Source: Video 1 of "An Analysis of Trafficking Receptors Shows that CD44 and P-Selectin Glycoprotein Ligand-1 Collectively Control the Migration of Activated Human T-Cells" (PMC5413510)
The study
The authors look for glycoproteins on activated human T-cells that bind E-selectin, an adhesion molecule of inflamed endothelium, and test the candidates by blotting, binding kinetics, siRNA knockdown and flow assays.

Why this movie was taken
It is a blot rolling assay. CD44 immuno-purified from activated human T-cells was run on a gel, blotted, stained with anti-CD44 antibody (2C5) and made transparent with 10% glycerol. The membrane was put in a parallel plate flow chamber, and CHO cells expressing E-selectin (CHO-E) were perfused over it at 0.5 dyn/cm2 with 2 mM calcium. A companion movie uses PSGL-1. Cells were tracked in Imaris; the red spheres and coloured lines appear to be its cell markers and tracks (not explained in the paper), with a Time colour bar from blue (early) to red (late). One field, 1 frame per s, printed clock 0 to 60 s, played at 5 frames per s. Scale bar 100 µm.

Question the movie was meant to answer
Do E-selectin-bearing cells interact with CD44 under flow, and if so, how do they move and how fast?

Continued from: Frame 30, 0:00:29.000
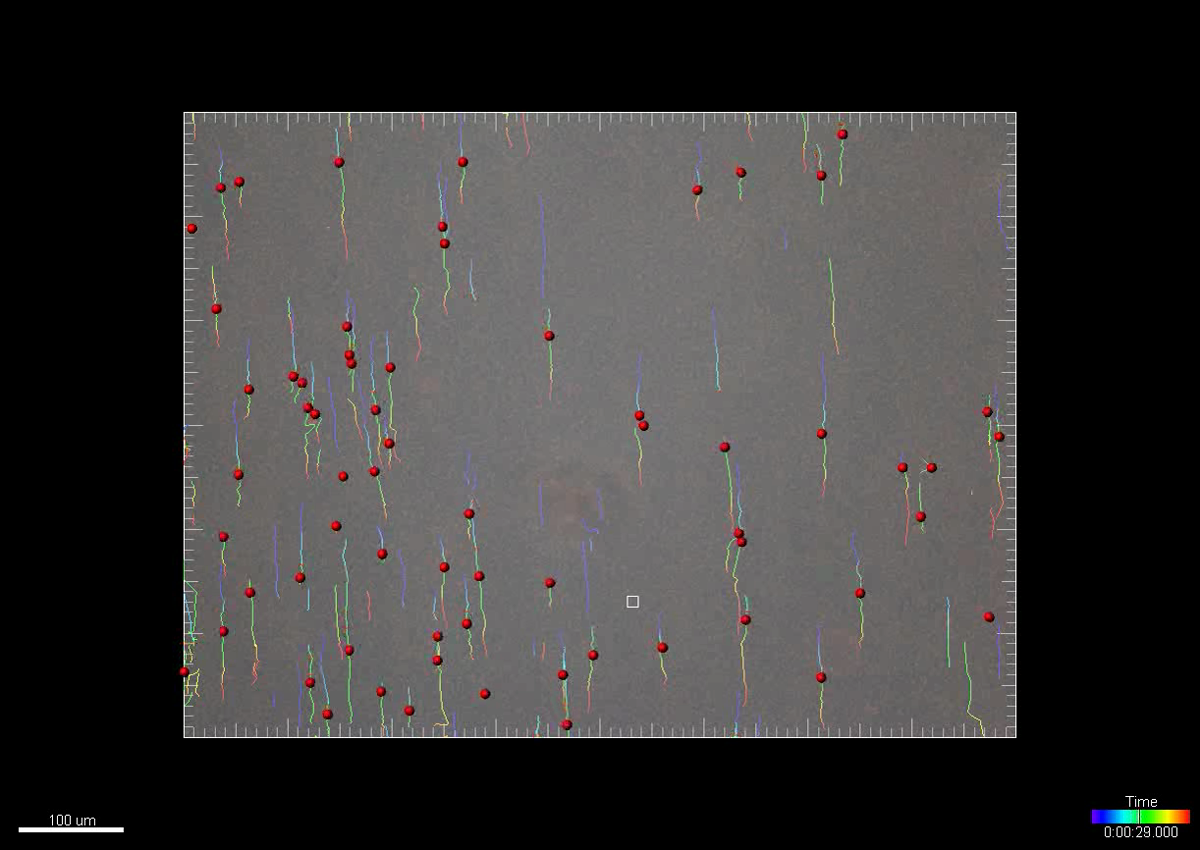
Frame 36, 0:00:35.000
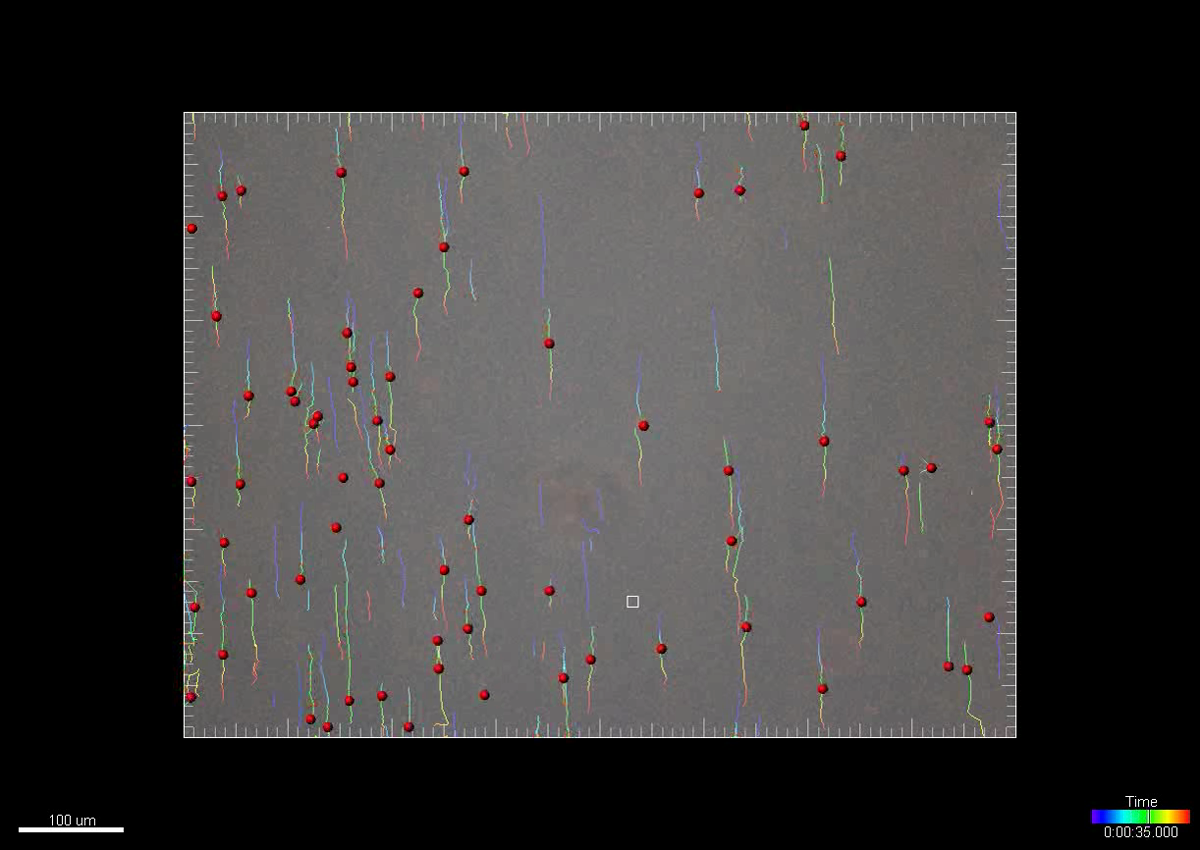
The E-selectin bonds still let most CHO-E cells creep forward, averaging about 0.5-3 µm/s over these 6 s. One stepwise roller advances roughly 50 µm, with steps from about 2 to 16 µm/s, and stays tethered.

Bond failure can also follow apparent stability: one cell rolls nearly 30 µm, holds almost still for about 3 s, then vanishes. Two slow rollers vanish in the same second, with no new cell appearing directly downstream of any of the three, so flow probably carried them off, barring missed detections.

At least two cells are probably captured inside the field. One advances about 20 µm in its first second, then slows to about 6 µm/s, as if gaining bonds. Another crosses the upstream edge already rolling.

Three close pairs become single markers. These are not simply split detections, because each follower had been tracked separately. In one pair a cell that rolled about 60 µm reaches a motionless cell; in another a faster roller closes on a slower one from about 12 to 7 µm. The cells probably come into contact and the tracker can no longer separate them, so a lost marker here need not mean release. Six markers have almost no drawn track, so they barely move all minute; nonspecific sticking is plausible for these.

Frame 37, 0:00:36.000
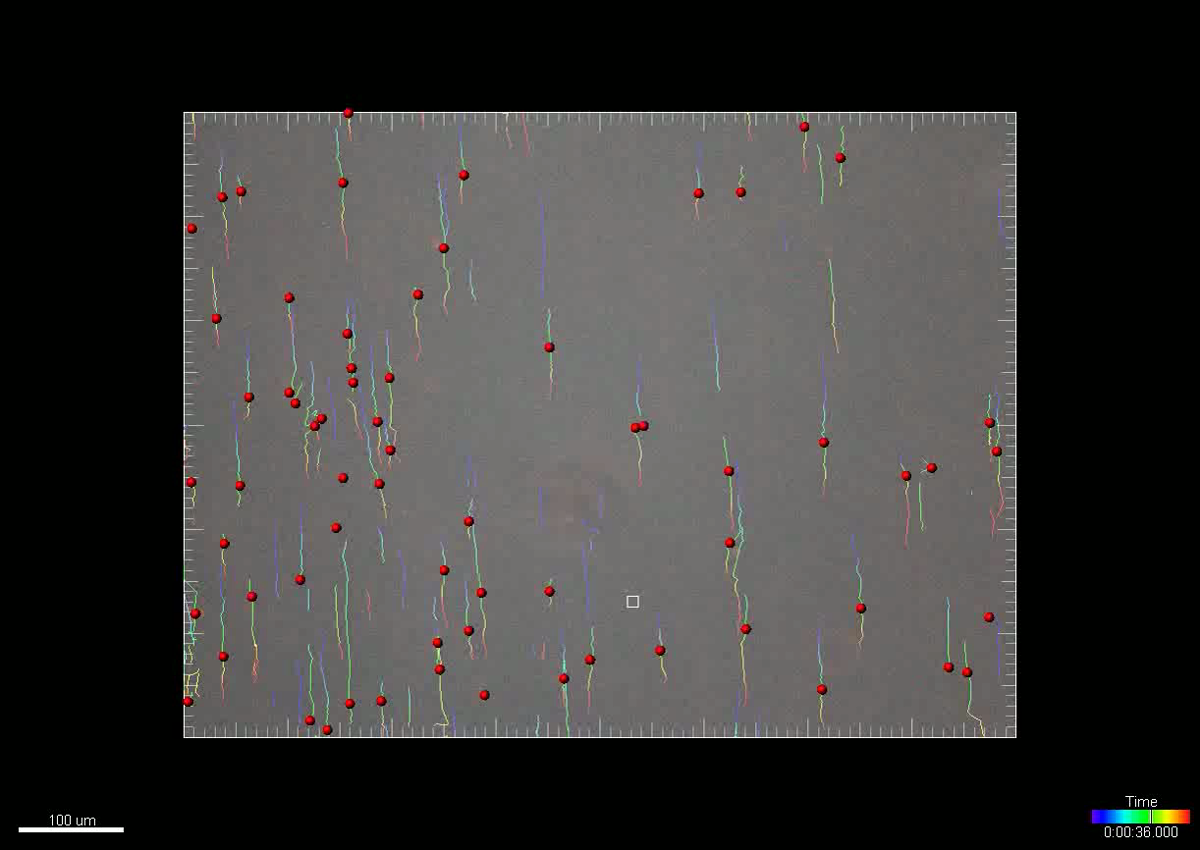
The E-selectin bonds keep nearly every CHO-E cell tethered through this second, with no clear loss inside the field. The one marker that disappears was about 10 µm from the downstream edge, so that cell probably rolled out. Most cells advance about 0-4 µm, a few 5-7 µm and one about 10 µm. That spread again suggests differences in local bonding, and the motionless cells remain in place.

One cell is probably captured from flow: it appears well inside the field, where its drawn track begins, about 90 µm upstream of a close pair. Because no attached neighbour is marked immediately upstream, direct contact with the blot is more likely than help from another cell. An earlier track overlaps the same path, perhaps marking a CD44-rich lane or simply a shared streamline.

A second cell enters at the upstream edge. A marker also appears about 8 µm beside the motionless cell that a roller reached at about 29 s. It is probably that roller, tracked as a separate cell again after some 6 s against its neighbour. If so, neither cell was released by the contact.

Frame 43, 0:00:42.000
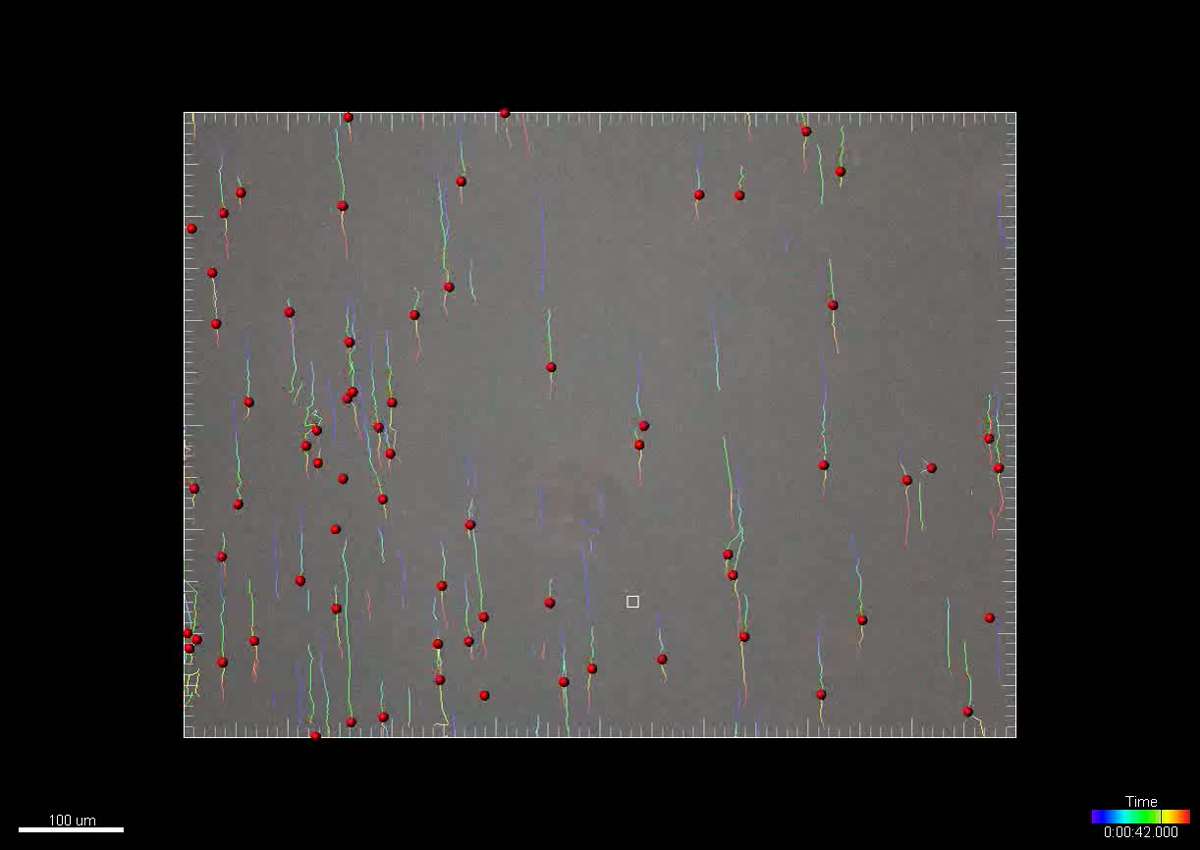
The E-selectin bonds keep most CHO-E cells on the CD44 through these 6 s, at about 0.5-4 µm/s, while about ten cells stay within 2 µm. One cell jumps about 20 µm, nearly stops for 3 s, then jumps about 13 µm again without release, so some bonds probably held or quickly re-formed.

At least three cells are probably captured well inside the field. One slows from about 16 to 6 µm/s after initially speeding up, while another creeps at about 4 µm/s, then steps about 16 µm. The cell caught a second before this interval has rolled about 14 µm more, supporting real capture.

Two cells sitting almost side by side separate, one advancing about 16 µm while the other stays, again pointing to local bonding. Two others, nearly still for 5 s, lurch about 15 µm in the same second, perhaps because they are attached to each other.

At least one interior cell is lost. In a crowded group four markers become three, but identity swaps there make release uncertain.

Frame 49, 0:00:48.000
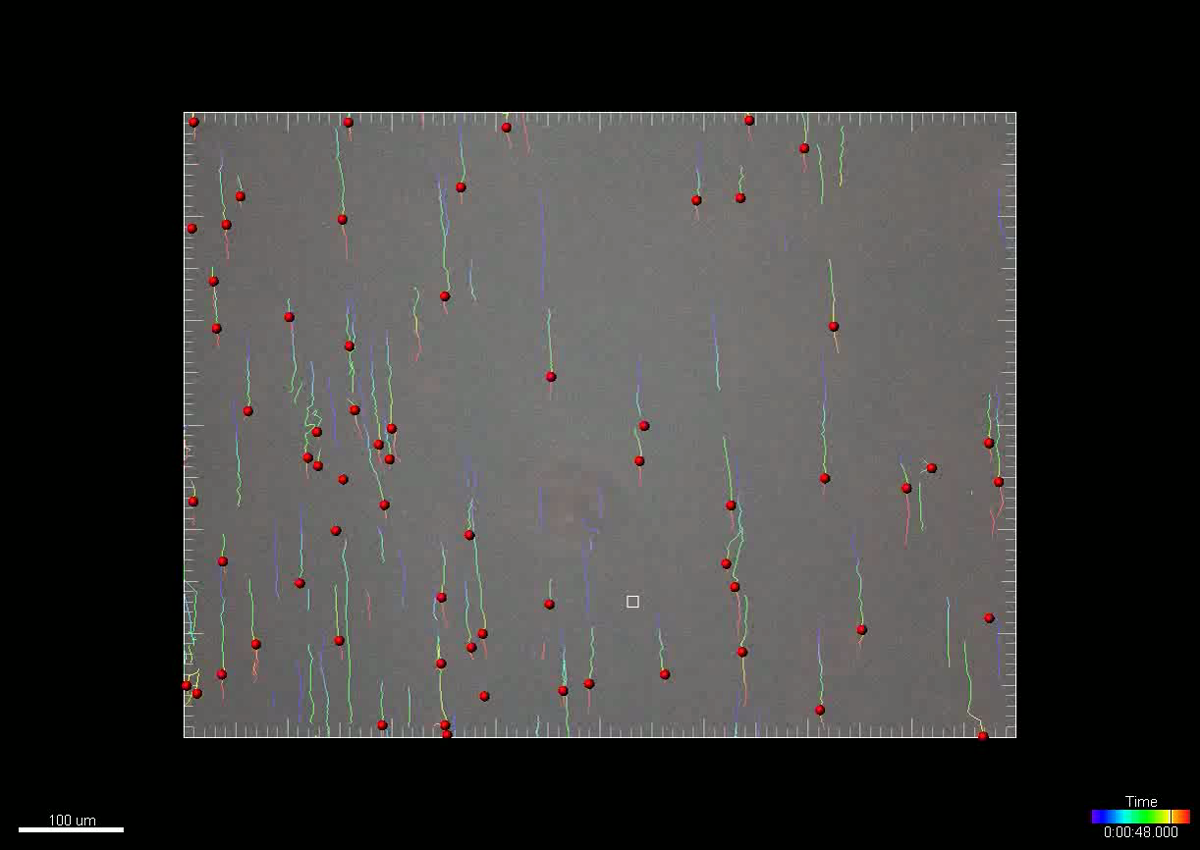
The E-selectin bonds still let most CHO-E cells roll in short advances, averaging about 0.5-3 µm/s over 6 s. At least three cells leap about 19-22 µm in one second, then almost stop within a second or two. Losing most bonds, sliding, then re-forming several would explain this, since none is swept away. Neighbours still differ: one of a close pair advances about 15 µm while the other stays.

Two cells are probably released inside the field: each is nearly still for 1-2 s, then vanishes where its drawn track ends. A third vanishes at 48 s, but its track continues downstream, so a tracking gap is likelier. Others leave at the downstream edge.

I see no secure new interior capture; two cells enter at the upstream edge. One cell last marked at 41 s reappears at 43 s about 7 µm farther along its track and then creeps only about 7 µm, so its absence at 42 s, which could have looked like a loss, was probably a missed detection. Another drops out only at 46 s and returns about 3 µm away.

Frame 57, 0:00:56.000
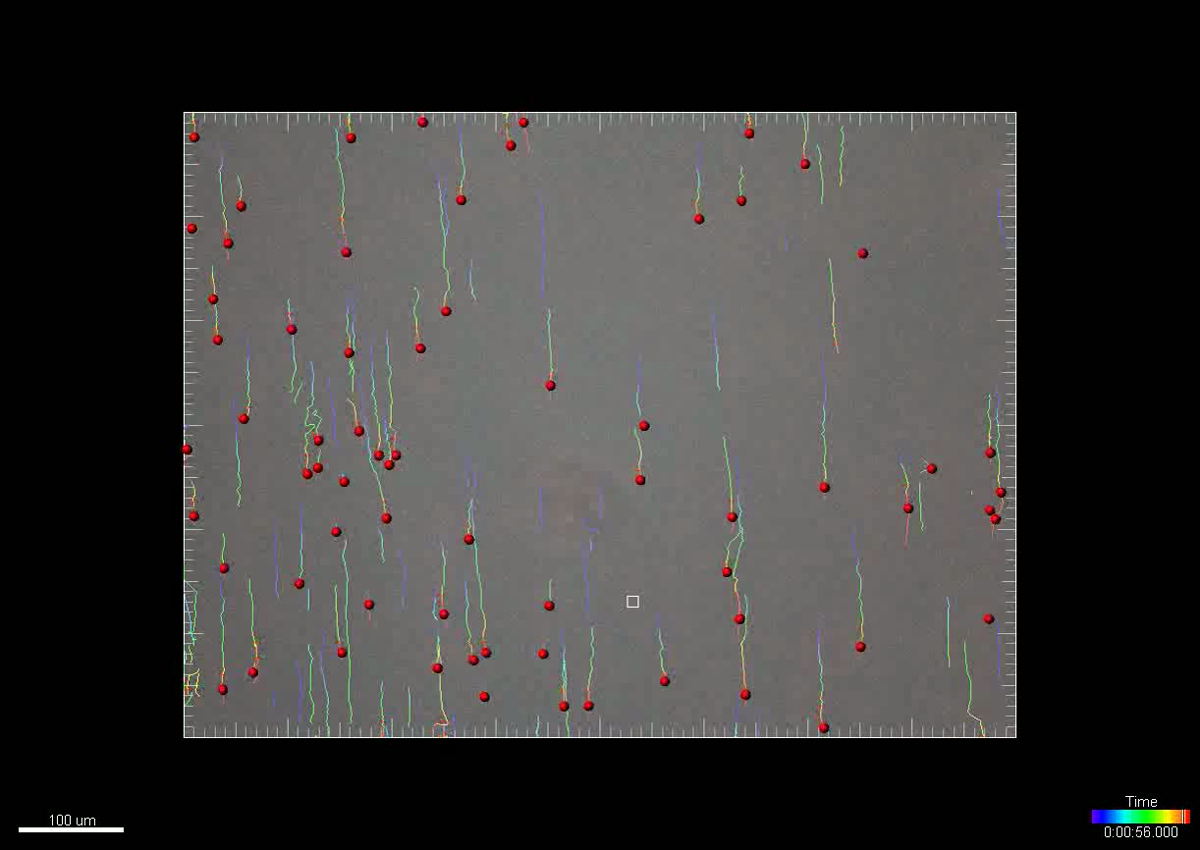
The E-selectin bonds still both capture and release CHO-E cells, while most attached cells roll at about 0.5-2.5 µm/s and about ten barely move. Three cells are probably captured well inside the field. One advances about 11 µm in 2 s, then only about 3 µm; another creeps about 10 µm in 4 s; the third holds still for 3 s from first detection, so bonds strong enough to stop a cell can apparently form within a second.

One cell creeps, lurches about 14 µm in a second, then vanishes, probably because its remaining bonds failed. By contrast, another lurches about 23 µm but then slows to about 2 µm/s, as if bonds re-formed. Two neighbours near the side edge vanish together, but release is uncertain there.

A cell reappears at 49 s on an existing track and rolls on, supporting the tracking gap suspected at 48 s. One marker briefly becomes two about 8 µm apart, again probably a split detection.

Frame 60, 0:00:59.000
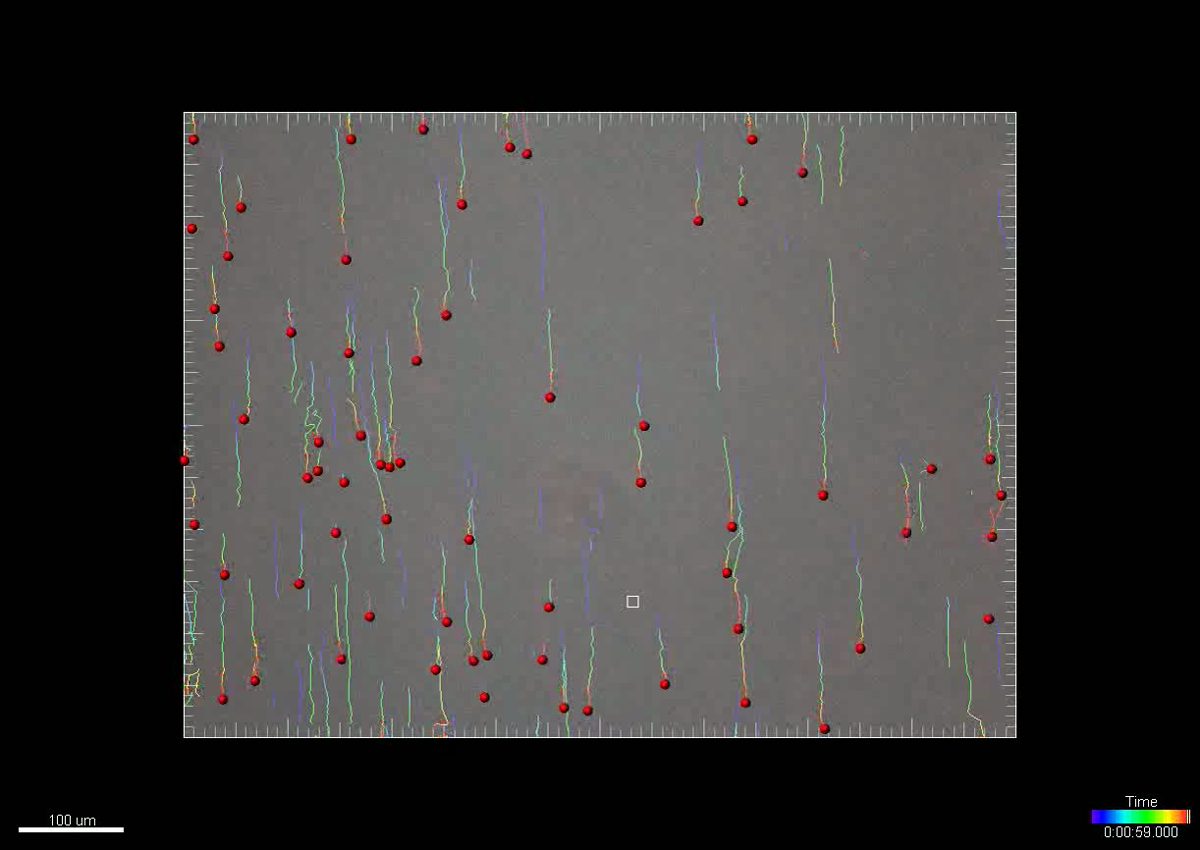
The E-selectin bonds keep almost every CHO-E cell tethered as the minute ends. Most cells average about 0-3.5 µm/s over these 3 s, and more than a third move 2 µm or less. I see no new capture, so delivery and bonding remain irregular. One interior cell with almost no drawn track loses its marker within the first second, and none appears downstream. It may have been released, but a missed detection of a cell still bound is equally possible.

Rolling is still stepwise. One marked cell hardly moves for 2 s, then lurches about 19 µm. Another, near the upstream edge, does the reverse, advancing about 20 µm, then 2-3 µm, then 7 µm, as if load-bearing bonds were lost and regained. Two markers about 9 µm apart near the side edge become one, perhaps a split detection or two cells in contact.

Across the minute, slow, stop-start, reversible rolling fits selectin binding to CD44 glycans. Without a calcium-free or CD44-free control, however, this movie alone cannot prove specificity, and the motionless cells remain ambiguous.

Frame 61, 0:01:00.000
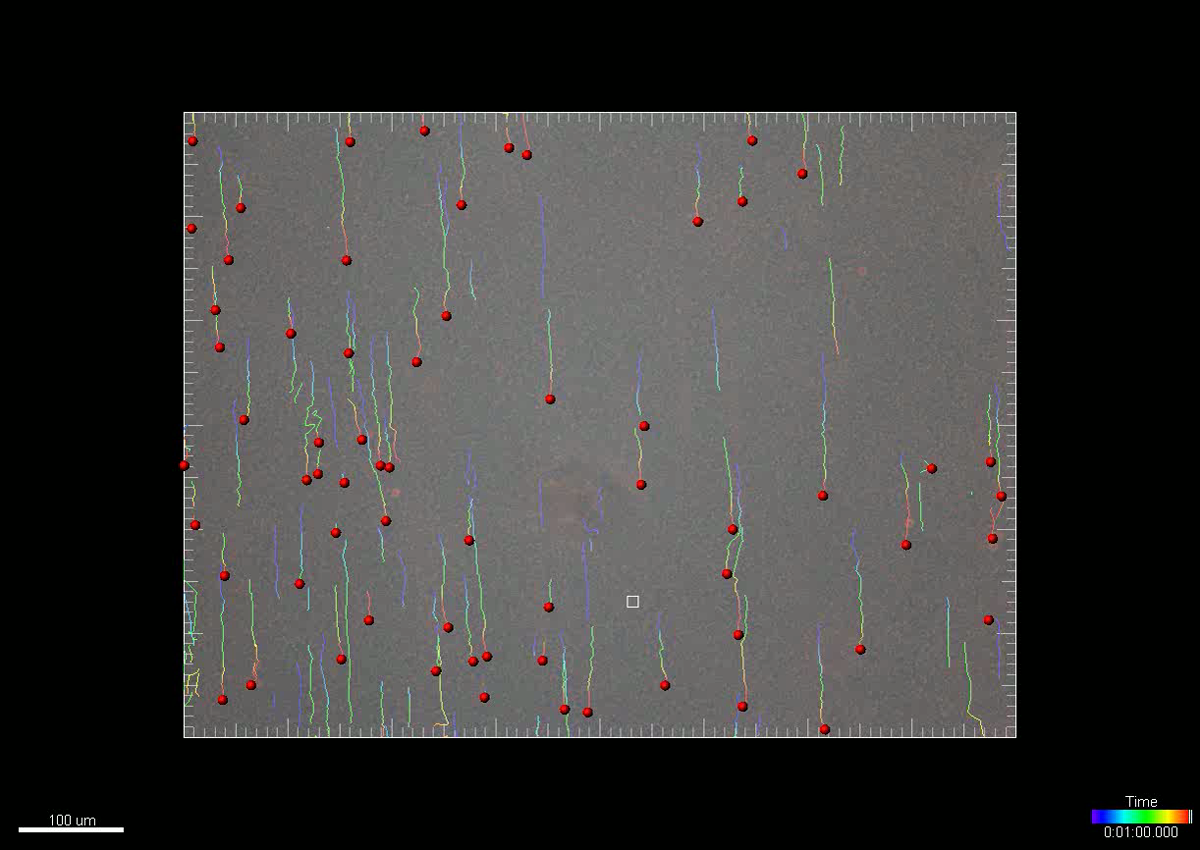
The E-selectin bonds keep nearly every CHO-E cell tethered through the final second, which looks like a quiet phase. Most cells advance no more than 2 µm, and a few roll about 4-7 µm. Bonds probably still turn over, but enough share the load to prevent long steps. I see no new capture.

Three faint, cell-like objects carry no marker, so some apparent losses are cells that stayed bound. One marker, in a tight group of three, vanishes while its neighbours hardly move; an object now lies nearly 30 µm downstream, so that cell may have lost most of its bonds and lurched forward, missed by the tracker, rather than being swept away. A second object lies about 17 µm downstream of the interior cell whose marker was lost at 57 s. That cell probably was not released but rolled on.

The longest marked step is about 12 µm. The third object lies about 20 µm upstream of that cell's new position, so the marker may have shifted from the middle of two cells to one. That would overstate the roll and, perhaps, its 19 µm lurch a second earlier.

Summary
E-selectin on the CHO-E cells tethers them to the blotted T-cell CD44 as calcium-dependent bonds to its glycans, probably sialyl Lewis X-type, form ahead and break behind. In other human blood cells, CD44 carrying these glycans (HCELL) binds E-selectin (PMC5780348). Cells tracked for the whole minute mostly average about 1-2.5 µm/s, all downstream, roughly 100-fold below my estimate for free cells. Their motion is stop-start: at 24-29 s one covers 2, then 35, 15, 2 and 18 µm in successive seconds without release. Rolling neutrophils also jump forward when one load-bearing tether breaks (PMC4928115), so loss of a few bonds is a plausible cause.

Attachment is reversible. Marked cells fall from about 62 at 7 s to 53 at 17 s, recover to 63 by 22 s, then hold at about 61-70, ending at 65 against 55 at the start. Some cells vanish after pausing, so a pause need not be permanent sticking. Neighbours in the same flow often move differently, so local bond number or CD44 density probably sets speed. Rollers also run into attached cells: one reaches a motionless cell at about 29 s, appears to emerge at its side at 36 s and rolls on. Cells in contact, one-second tracking gaps and unmarked cells in the last frame all imitate capture or release, so marker losses overstate true detachment.

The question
Partly. CHO-E cells do interact with the CD44 blot under flow: they tether, creep downstream in steps, and probably detach and are recaptured. Of 26 cells followed from 0 to 60 s, 18 average about 1.2-2.6 µm/s, two move slowly (0.6-0.9) and six hardly move; over short intervals most move at 0.5-5 µm/s, with lurches up to about 35 µm in a second. This fits selectin-mediated rolling, although rotation is not resolved. The companion PSGL-1 movie shows similar stop-start movement, with the same median speed (about 2 µm/s for cells tracked at least 10 s) but a faster upper range, so this motion is not peculiar to CD44. Specificity is not shown, because there is no CD44-free region, calcium removal, E-selectin block or E-selectin-negative cell. At 1 frame per s, free cells and individual releases are also missed. A few motionless cells may be nonspecifically stuck.

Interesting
1. Some "motionless" cells creep. Three advance about 9-10 µm downstream between 0 and 60 s and one about 4 µm, while two stay within 1 µm, so drift is unlikely. They may be heavily bonded rollers rather than stuck cells. Moderately sure. Test: add EDTA under flow; E-selectin-bound cells should release.

2. Some rollers slow with time. Of 20 followed throughout, 14 are slower at 48-60 s than at 0-18 s; one falls from about 3 to 1.4 µm/s, and another rolls about 70 µm by 29 s, then nearly halts. Six speed up, and the median over all marked cells shows no steady fall, arguing against simple flow decline. Bonds may accumulate, or CD44 may be patchy. Low confidence. Test: compare speeds by position and contact time, with CD44 staining mapped and flow monitored.

3. Cells stay crowded on one side, with about 60% in some 37% of the field's width at both 0 and 60 s. This could be a CD44-rich lane or uneven delivery. The pattern is clear, its cause is not. Test: reverse the flow, rotate the blot, or perfuse inert beads.

